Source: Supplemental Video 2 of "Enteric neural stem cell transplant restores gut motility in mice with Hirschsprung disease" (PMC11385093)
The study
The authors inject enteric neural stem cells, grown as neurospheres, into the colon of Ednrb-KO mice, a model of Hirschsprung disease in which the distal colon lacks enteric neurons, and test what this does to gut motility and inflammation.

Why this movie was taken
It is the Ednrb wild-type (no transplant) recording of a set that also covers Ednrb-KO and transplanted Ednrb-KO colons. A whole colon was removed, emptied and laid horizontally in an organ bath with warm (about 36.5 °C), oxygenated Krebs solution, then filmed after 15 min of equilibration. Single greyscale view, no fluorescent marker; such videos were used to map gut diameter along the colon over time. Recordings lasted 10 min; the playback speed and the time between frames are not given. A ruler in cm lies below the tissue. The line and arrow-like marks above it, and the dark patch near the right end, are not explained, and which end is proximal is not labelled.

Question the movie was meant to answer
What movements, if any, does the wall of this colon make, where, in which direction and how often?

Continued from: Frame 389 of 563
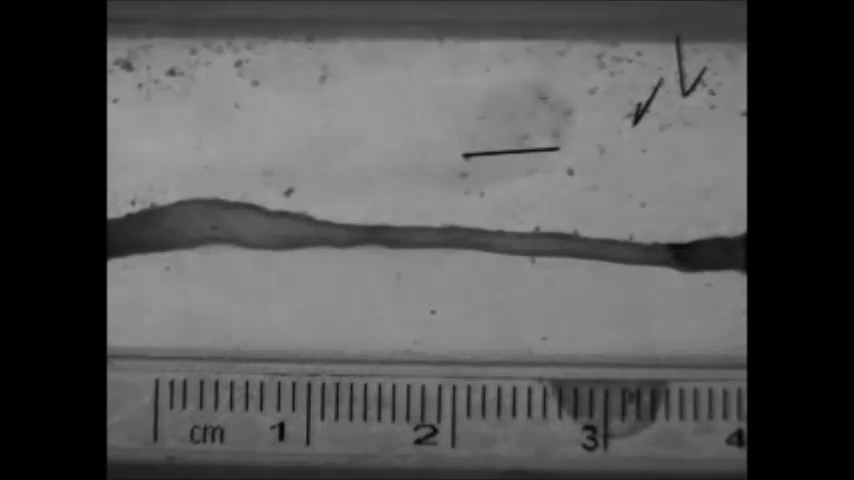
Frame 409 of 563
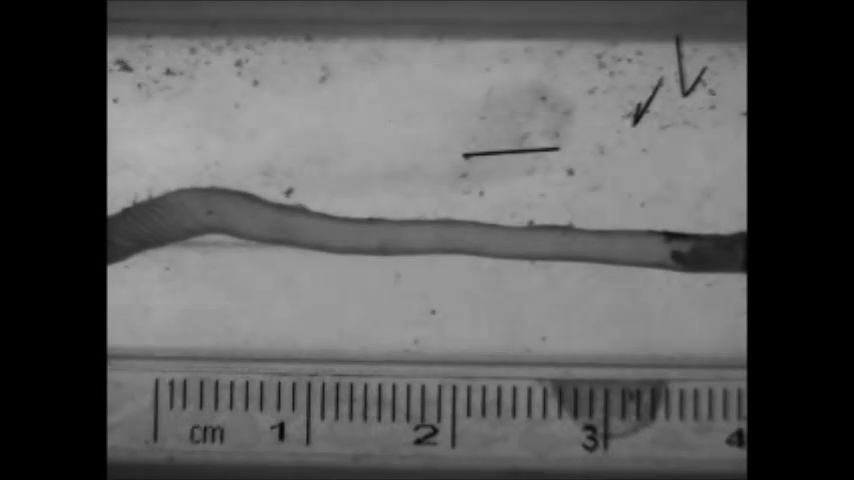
The fifth contraction ends and the colon returns to its filled, relaxed state, so the early onset did not prevent full recovery. Between about 1.4 cm and the dark patch, the tube widens from 1.4–1.6 to roughly 2.3 mm. The circular muscle is probably losing excitatory drive while fluid re-enters, perhaps helped by nitric oxide inhibition. Reopening spreads from about 1.2 cm at frame 392, and a slight waist remains near 1.4 cm at 396. The portion around 2.5 cm lags and is largely open by 402, after which calibre is nearly steady. This late opening matches earlier relaxations.

As the muscle relaxes, the wide end stays about 3 mm across but arches upward, opening a gap beneath it. The surface spot rises with the wall and stays near mid-wall, so the tube is bending rather than rolling. Relaxing longitudinal muscle probably lengthens a tube held at its ends, although refilling could also make it bow. Oblique folds reappear by 406–409, but no new pinch accompanies them. Net propulsion remains unproven.

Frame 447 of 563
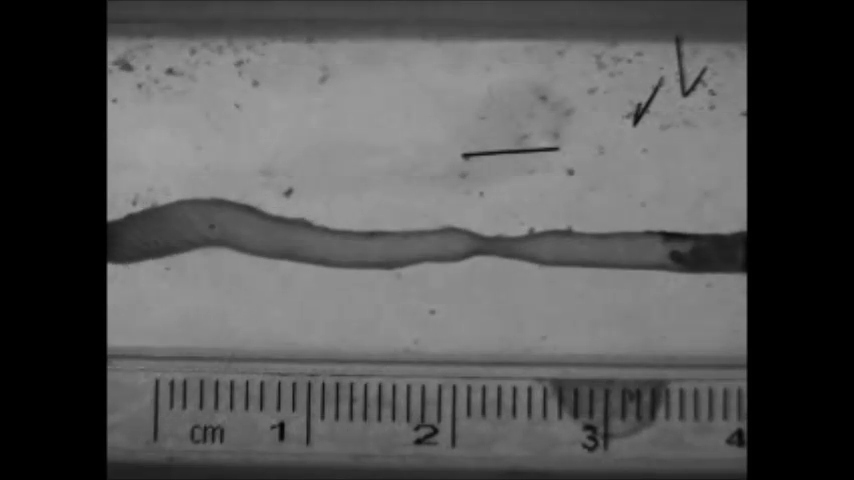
The colon breaks its pattern: a short stretch of circular muscle contracts in mid-tube, with no squeeze arriving from the wide end. Apart from a shallow dip of about 0.3 mm in the opaque stretch beyond the patch around frames 416–421, the wall is quiet through 434. From 435 it narrows between about 1.7 and 2.2 cm, as two neighbouring spots with a small bulge between them by 441. By 447 the spot nearer the wide end has reopened and one tight waist, roughly 1.2–1.3 mm, sits near 2.2 cm, with 2.3–2.6 mm of open tube on both sides. The two spots began almost together and the one nearer the wide end let go first, so the centre of the contraction moved a few millimetres toward the presumed anal end.

Earlier fronts left the first centimetre visibly closed, so a missed sweep is unlikely. The site is probably a local burst of excitatory enteric output, or muscle excited by interstitial cells of Cajal. It could grow into a motor complex or fade as a segmental contraction.

The wide end keeps about 3 mm calibre, but its arch sinks nearly 1 mm by 447, perhaps as longitudinal muscle shortens the tube. No net propulsion is shown.

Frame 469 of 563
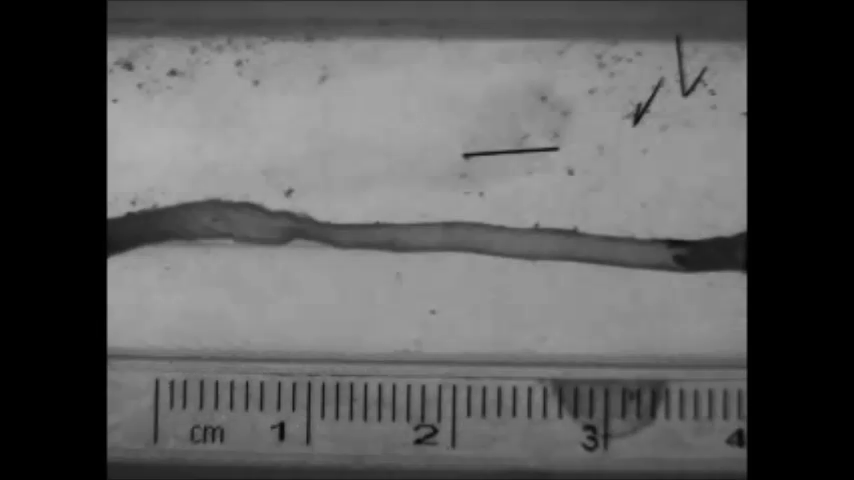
The mid-tube ring fades as a local contraction, and a sixth sweep starts separately at the presumed proximal end. The waist slips from about 2.2 to 2.4 cm while loosening by frame 451, then is gone by 454. By 451 the edge of view is already darkening and narrowing, its oblique folds sharp; by 454 it is pinched and the surface spot has rolled to the upper edge. By 462 circular muscle has closed the first centimetre to about 1.4 mm. The front stalls near 0.9–1 cm through 465, while the tube ahead stays near 2.3–2.4 mm. By 469 the wide end has reopened to about 2.5 mm, the tightest point is near 1 cm, and the downstream tube is narrowing to 1.8–2.0 mm.

This front follows the fifth by about 80 frames, near the average, so the local ring did not obviously reset the rhythm. Probably a small group of enteric neurons, or locally excited muscle, produced the ring, while the circuitry timing the sweeps recovered independently. Still no bolus advances.

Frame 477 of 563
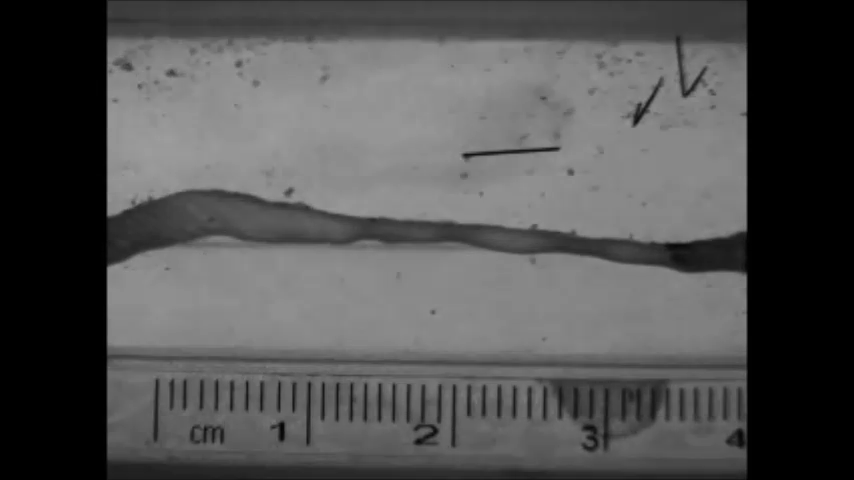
The sixth contraction moves into the downstream colon while the muscle behind it lets go. The reopened end returns to about 3 mm, and its boundary with the narrowed tube shifts from about 1 to 1.4 cm. Beyond that boundary the tube narrows from 1.8–2.1 to 1.2–1.6 mm up to the dark patch, most of it by frame 473. This again suggests broad excitatory drive arriving nearly together, with some passive emptying possible.

Closure is less even this time: the tube is tightest near 2.0 and 2.8 cm, with a paler, 1.6 mm pocket near 2.4 cm, probably holding a little fluid. The pocket lies close to where the local ring faded, so that muscle may be less excitable after its burst, but this is a guess.

The wide end arches again, now while the downstream tube is still contracted. General longitudinal relaxation, my frame 409 explanation, is therefore less certain; local refilling, or circular squeezing that lengthens the tube, could contribute.

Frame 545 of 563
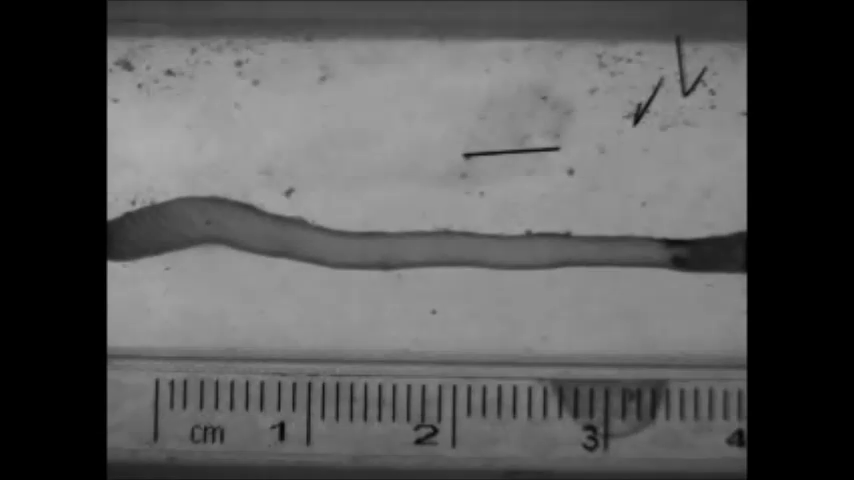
The colon relaxes after the sixth sweep, then contracts by itself at the far end. By frame 488 the stretch from 1.4 cm to the dark patch is open to about 2.2–2.6 mm, and the visible wall stays quiet to 512. Over frames 500–511, however, the opaque stretch beyond the patch narrows by about 0.3 mm, longer than its earlier dips. From 514 circular muscle closes near 3.05 cm and the closure spreads both ways, so that by 522 the tube is about 1.2 mm wide from 2.75 cm into the patch. Its abrupt edge creeps less than a millimetre toward the wide end by 530, then withdraws, and the wide end stays near 3 mm, so a missed sweep is unlikely.

A local population of excitatory neurons, or the muscle's own excitability, probably holds this segment closed. Because closure starts about 3–4 mm short of the patch, it is not a simple spread from beyond it, though the preceding dip there may be related. Fluid upstream is not visibly swollen. By 545 it has reopened to about 2.1–2.4 mm.

So this colon mixes recurring anal-going sweeps with local contractions. In other mouse colons, small distal contractions often precede the next proximal complex (PMC11937701). The edge of view is now slightly narrower and its folds are sharp, perhaps an overture to the seventh sweep, expected about now, but no ring has formed.

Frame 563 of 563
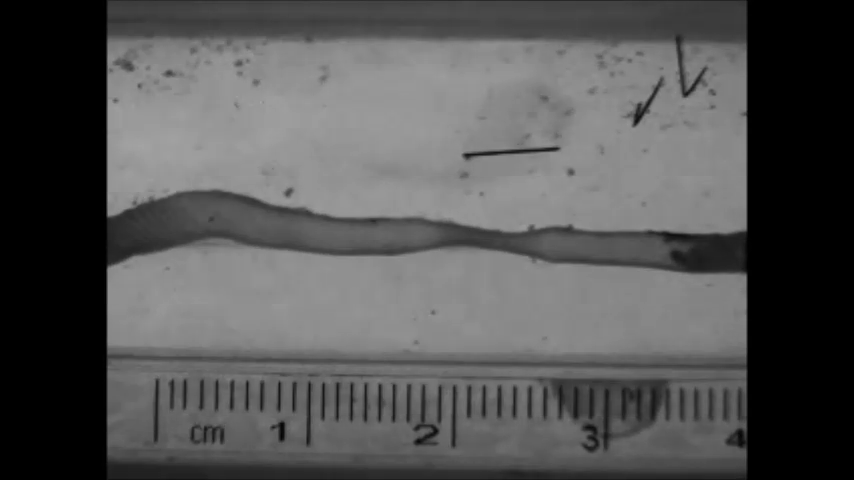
The colon ends the recording with another local ring in mid-tube, not a seventh full sweep. The edge of view narrows modestly, to roughly 2.2 mm at about frames 549–555, then reopens to about 3.3 mm by 563 without sending a front onward; the wall a few millimetres ahead barely narrows, so this is perhaps an aborted sweep. From about 556, as the pinch lets go, circular muscle closes near 2.2–2.4 cm to roughly 1.4 mm by the last frame, while both sides stay at 2.5 mm. The wall on the presumed proximal side rises and rolls slightly, probably pulled by the contraction.

The site nearly matches the frame 447 ring, so this stretch may hold a locally excitable group of enteric neurons or muscle. Neural spread from the failed pinch through still-open gut is also possible. About 100 frames have passed since the sixth front reached 1 cm, slightly beyond the longest earlier interval of about 91.

Overall, this wild-type colon shows six anal-going sweeps, if the folded end is proximal, about 80 frames apart on average, plus local contractions. The ring's fate and net propulsion remain unknown.

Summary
This colon generates its own movements. Circular muscle closes the lumen, longitudinal muscle probably adds lifting and bending, and enteric neurons probably set the sequence. The movie opens with the downstream colon narrowed, probably late in an earlier contraction, and that stretch opens from both flanks by frame 17. Six sweeps then enter from the folded, presumed proximal end, with fronts near 1 cm at about frames 64–67, 150, 221–226, 310–317, 378–380 and 460–466. Each begins as a slow pinch at the edge of view. Muscle then closes the first centimetre within a few frames while the tube ahead stays open, a ring creeps from about 1 to 1.4 cm as muscle behind lets go, and the stretch to the dark patch narrows almost together. Relaxation closes in from both flanks, the part near 2.4–2.7 cm usually opening last. The colon is nearly still between sweeps, apart from shallow dips beyond the patch (frames 23–27, 189–192, 416–421, 500–511). Stronger local contractions appear late: mid-tube at 435–454, short of the patch at 514–542, and mid-tube again from 556. No seventh full sweep follows the brief pinch at 549–555.

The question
The movie answers this partly. The wall makes recurrent circular contractions that run from the folded end toward the dark patch. This is anal-going only if the folded end is proximal, which is likely but unlabelled; in other isolated mouse colons, 100 of 113 control motor complexes ran anally (PMC8934436). Intervals between fronts are roughly 63–91 frames, averaging about 80. That is about 1.4 min if the movie spans the full 10 min, within the 1–3 min reported for isolated mouse colon (PMC4021129); the real rate is not established. Local contractions lie at about 1.7–2.5 cm or at 2.7–3.5 cm. Net propulsion is not shown: fluid leaves the view during each squeeze, but its exit is unseen, and no bolus advances. One recording also cannot show how typical this is of wild-type colons.

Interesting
1. Each sweep has two steps: the first centimetre closes almost at once, then, after a pause, 1.7–3.3 cm narrows within a few frames. This could be a boundary between proximal and distal enteric circuits, held by inhibition. In mouse colon, blocking nitric oxide synthesis abolished the delay between proximal and distal firing (PMC8355373). I am sure of the pattern in all six sweeps, unsure of the cause. Test it with diameter maps plus intraluminal pressure, and ask whether that block removes the pause here.

2. Mid-tube rings form twice near 2.2–2.4 cm, and the first leaves the next sweep on time. This could be a locally excitable site with its own timing. Confidence is moderate to low, with two events. Calcium imaging of neurons, muscle and interstitial cells, with and without tetrodotoxin, would identify the driver.

3. Fluid probably moves backward during the second step. Assuming a round tube, each squeeze first removes about 60–80 µL from the view. The proximal end then regains about as much as the downstream stretch loses, with the total nearly flat in all six sweeps, and the downstream stretch finally refills from outside the view. The volumes are clear, but backflow is inferred, since matched inflow and outflow would look the same. This suggests mixing as much as propulsion. Dye or particles in the lumen would show flow.

